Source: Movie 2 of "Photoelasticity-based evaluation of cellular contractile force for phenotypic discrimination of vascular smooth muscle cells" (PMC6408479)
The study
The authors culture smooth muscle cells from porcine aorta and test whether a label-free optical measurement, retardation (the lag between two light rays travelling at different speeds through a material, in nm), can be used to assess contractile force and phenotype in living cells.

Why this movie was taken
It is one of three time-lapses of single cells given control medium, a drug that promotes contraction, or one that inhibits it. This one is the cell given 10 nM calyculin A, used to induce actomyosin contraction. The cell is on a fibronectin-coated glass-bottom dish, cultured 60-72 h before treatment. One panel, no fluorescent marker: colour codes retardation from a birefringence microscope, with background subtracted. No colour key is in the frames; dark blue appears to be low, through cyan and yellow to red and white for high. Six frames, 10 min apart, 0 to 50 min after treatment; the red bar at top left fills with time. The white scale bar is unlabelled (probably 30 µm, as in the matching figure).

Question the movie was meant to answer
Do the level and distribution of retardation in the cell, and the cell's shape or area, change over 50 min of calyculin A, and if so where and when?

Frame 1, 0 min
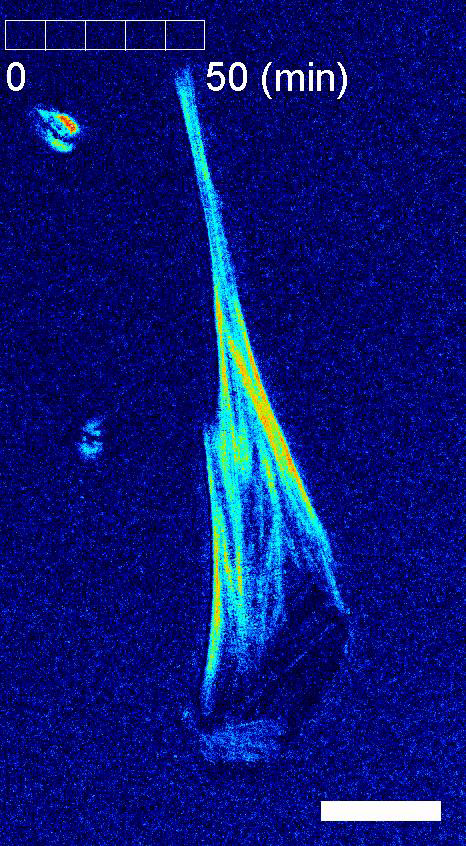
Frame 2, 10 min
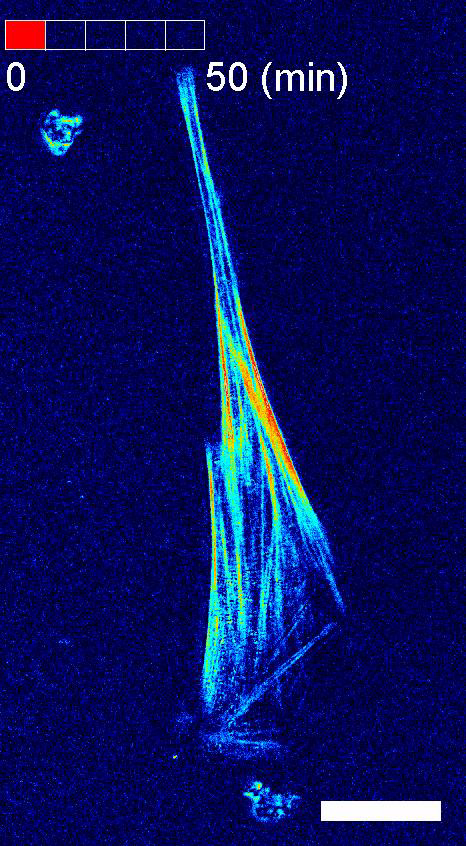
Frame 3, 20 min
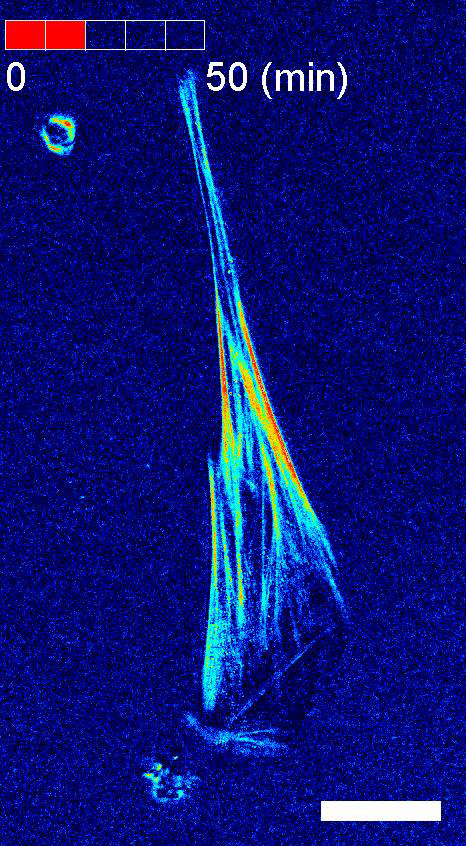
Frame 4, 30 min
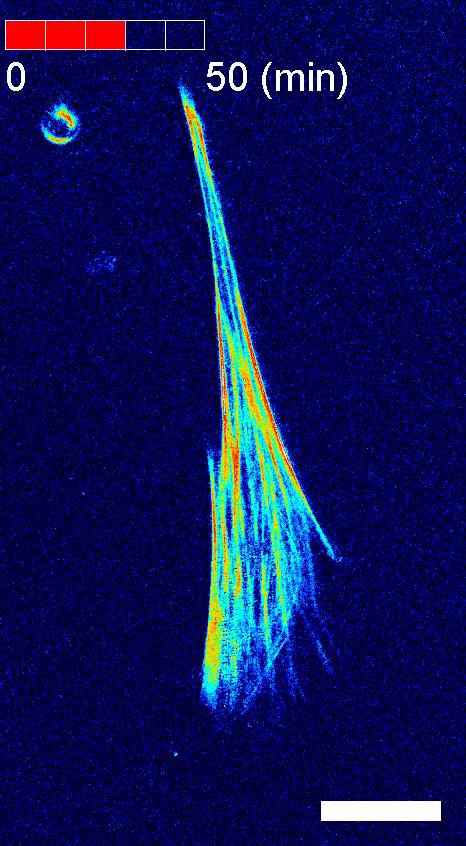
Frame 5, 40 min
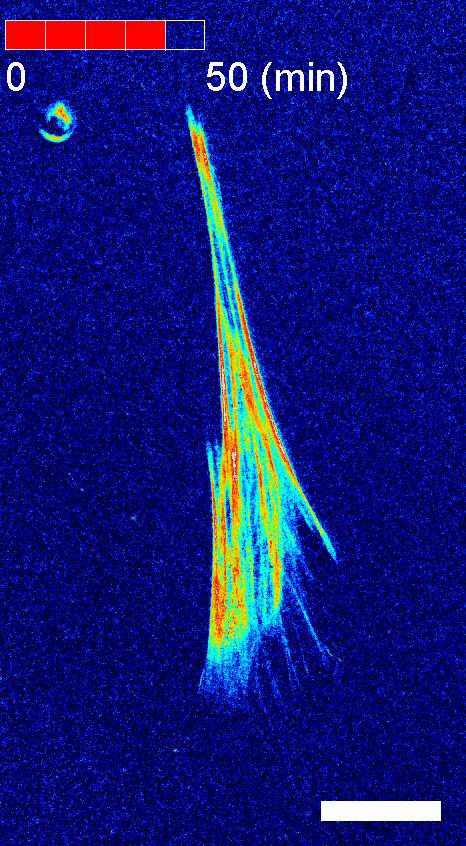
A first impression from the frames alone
Long-axis fibres reach further into the broad end just as the cell starts to shorten. Seen: at 20 min the near-parallel fan fibres stop short of the broad end, which holds a below-background area, an oblique fibre and transverse strands. At 30 min long-axis strands fill much of that region almost to the new edge, while the cell is shorter overall. Simple shortening of existing fibres would pull their ends inward, not outward. Inference: lamellar actin may have been realigned or recruited onto the fibre ends, the retracting lamella may have folded into pleats, or the fibres were already there and only became thick enough to detect. This could explain part of the cell-wide retardation jump without proportional tension.

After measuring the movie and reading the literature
End fibres fill in as cell starts shrinking
In the one smooth muscle cell filmed with a contraction-promoting drug, lengthwise fibres fill the broad end between 20 and 30 minutes, but faint fibres already reached nearly as far at 10 minutes, and brightening together with a darker background at 30 minutes accounts for most, though not clearly all, of the apparent outward reach.

What cannot be tested comes first. There is one calyculin A cell and one 20->30 min step, with no actin label, height, focus or azimuth data; the cause of the change is inference.

The first reader saw lengthwise fibres fill the broad end of this cell just as it began to shorten, and argued that shortening alone would pull their ends inward. The filling is there. Long-axis coverage in the broad end goes from 9.2 to 24.7 %, with at most 0.41 % in empty background.

The outward reach is real as a detected front and weaker as biology. The furthest detected segments lie further out at 30 than at 20 min in 6 of 7 strips. The pair is unfair, because the background floor falls from 0.20 to 0.13. With noise matched, 4-6 of 7 strips still advance, by a median of 33 px, about 8 µm. If the 30 min frame is also dimmed to 20 min brightness and given an opposing background, coverage matches 20 min (10.2 against 9.2 %), yet a median of 4 of 7 strips remains further out, by 14.5 px; a stronger offset removes the shift but overshoots the noise. So brightening plus background accounts for the coverage and for much, not clearly all, of the front. This corrects my first draft, which said the reach was unchanged.

The outermost limit has not moved: y 710, 718 and 720 at 10, 20 and 30 min. In the outermost band the signal is no stronger at 30 than at 10 min (0.133 and 0.145), and faint long-axis streaks are already there at 10 min. I therefore favour faint existing fibres gaining retardation, more at their outer parts, which is one of the first reader's own options. Recruitment or realignment of lamellar actin stays open: the -45 degree oblique fibre and the transverse strands vanish in the same step and steeper strands are seen. Against it, a steeper strand is visible at 10 min, and ten-minute spacing hides the path.

The Y-27632 movie warns that faint fibre ends fade as the floor rises (rank correlation -0.90, 6 frames, 1 cell), though drug time is mixed in and two equal-floor frames differ. The control movie shows no such filling.

The paper prints this cell without the 20 min frame, reports the central rise, and already names height, fibre formation and alignment as alternatives. Fusion and alignment of arcs into thicker fibres under tension is known from fluorescence. This is a single, low-interest case of a known kind, with a caution about background.

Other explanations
1) Lamellar or oblique actin realigned or recruited onto fibre ends, about 17 %. For: strongest oblique line at -45 to -47 degrees at 0, 10 and 20 min, replaced at 30 min by signal at -21 to -31 degrees; transverse strands vanish in the same step; residual front advance. Against: a second, steeper thin oblique strand is already there at 10 min; -21 to -23 degree lines score nearly as high as -45 at 0 min; no intermediate frame. 
2) Background/display artefact alone, about 8 %. For: 20->30 is a high-to-low floor step; an opposing background of 0.16 plus dimming removes the shift. Against: 10 min, also low-floor, is still less filled (9.3 vs 24.7 %); noise-matched coverage stays double. The offset test is my model, as azimuth data are not available. 
3) Folding or retraction fibres, about 8 %. For: thin splayed strands on the right at 30-40 min; retracting edge. Against: most gain is in the proximal fan. Untested (no height). 
4) Focus change, about 7 %. Not tested by measurement; interior fibres look sharp at 10-30 min by eye only.

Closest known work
PMC6408479 (opened; nearest): same cell; reports the central retardation rise and lists formation/alignment of stress fibres as possible causes. Left as new: only the description of broad-end filling in one cell and the measured background dependence. It cites Peterson et al. (not opened) for calyculin A inducing stress fibres and stretching them unevenly. 
PMC4714978 (opened, passages): arcs fuse and align into thicker ventral stress fibres with rising contractility; fluorescence, migrating cells, no calyculin A in the passages read. 
PMC7877910 (opened, passages): myosin-driven formation of thin stress fibres from cortex; different site and cells. 
PMC9561149 and PMC3718327: search results only.

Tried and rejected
My first draft's claim that reach was unchanged: rejected, because 6 of 7 strips advance and 4-6 of 7 after noise matching. Drift: speck moves 2-3 px. Over-strong added noise (filter SD 0.13-0.17) removed much of the difference but overshot the target. Dimming x0.5 plus noise also removes the shift (-15.5 px) but is stronger than the measured proximal ratio of 0.75. Fixed filter threshold: rise at y 640-660 (0.2 -> 4.1 %), no long-axis signal beyond y 680 at 30 min (0.0 %; 20 min 0.1 %). Strand-by-strand matching of line profiles: peaks shift several px, identity not secure. Whole-cell y extents unusable because of the overlay mask and merging with transverse strands. Single tips are noisy: at 40 min one strip reaches y 725 while most fall back.

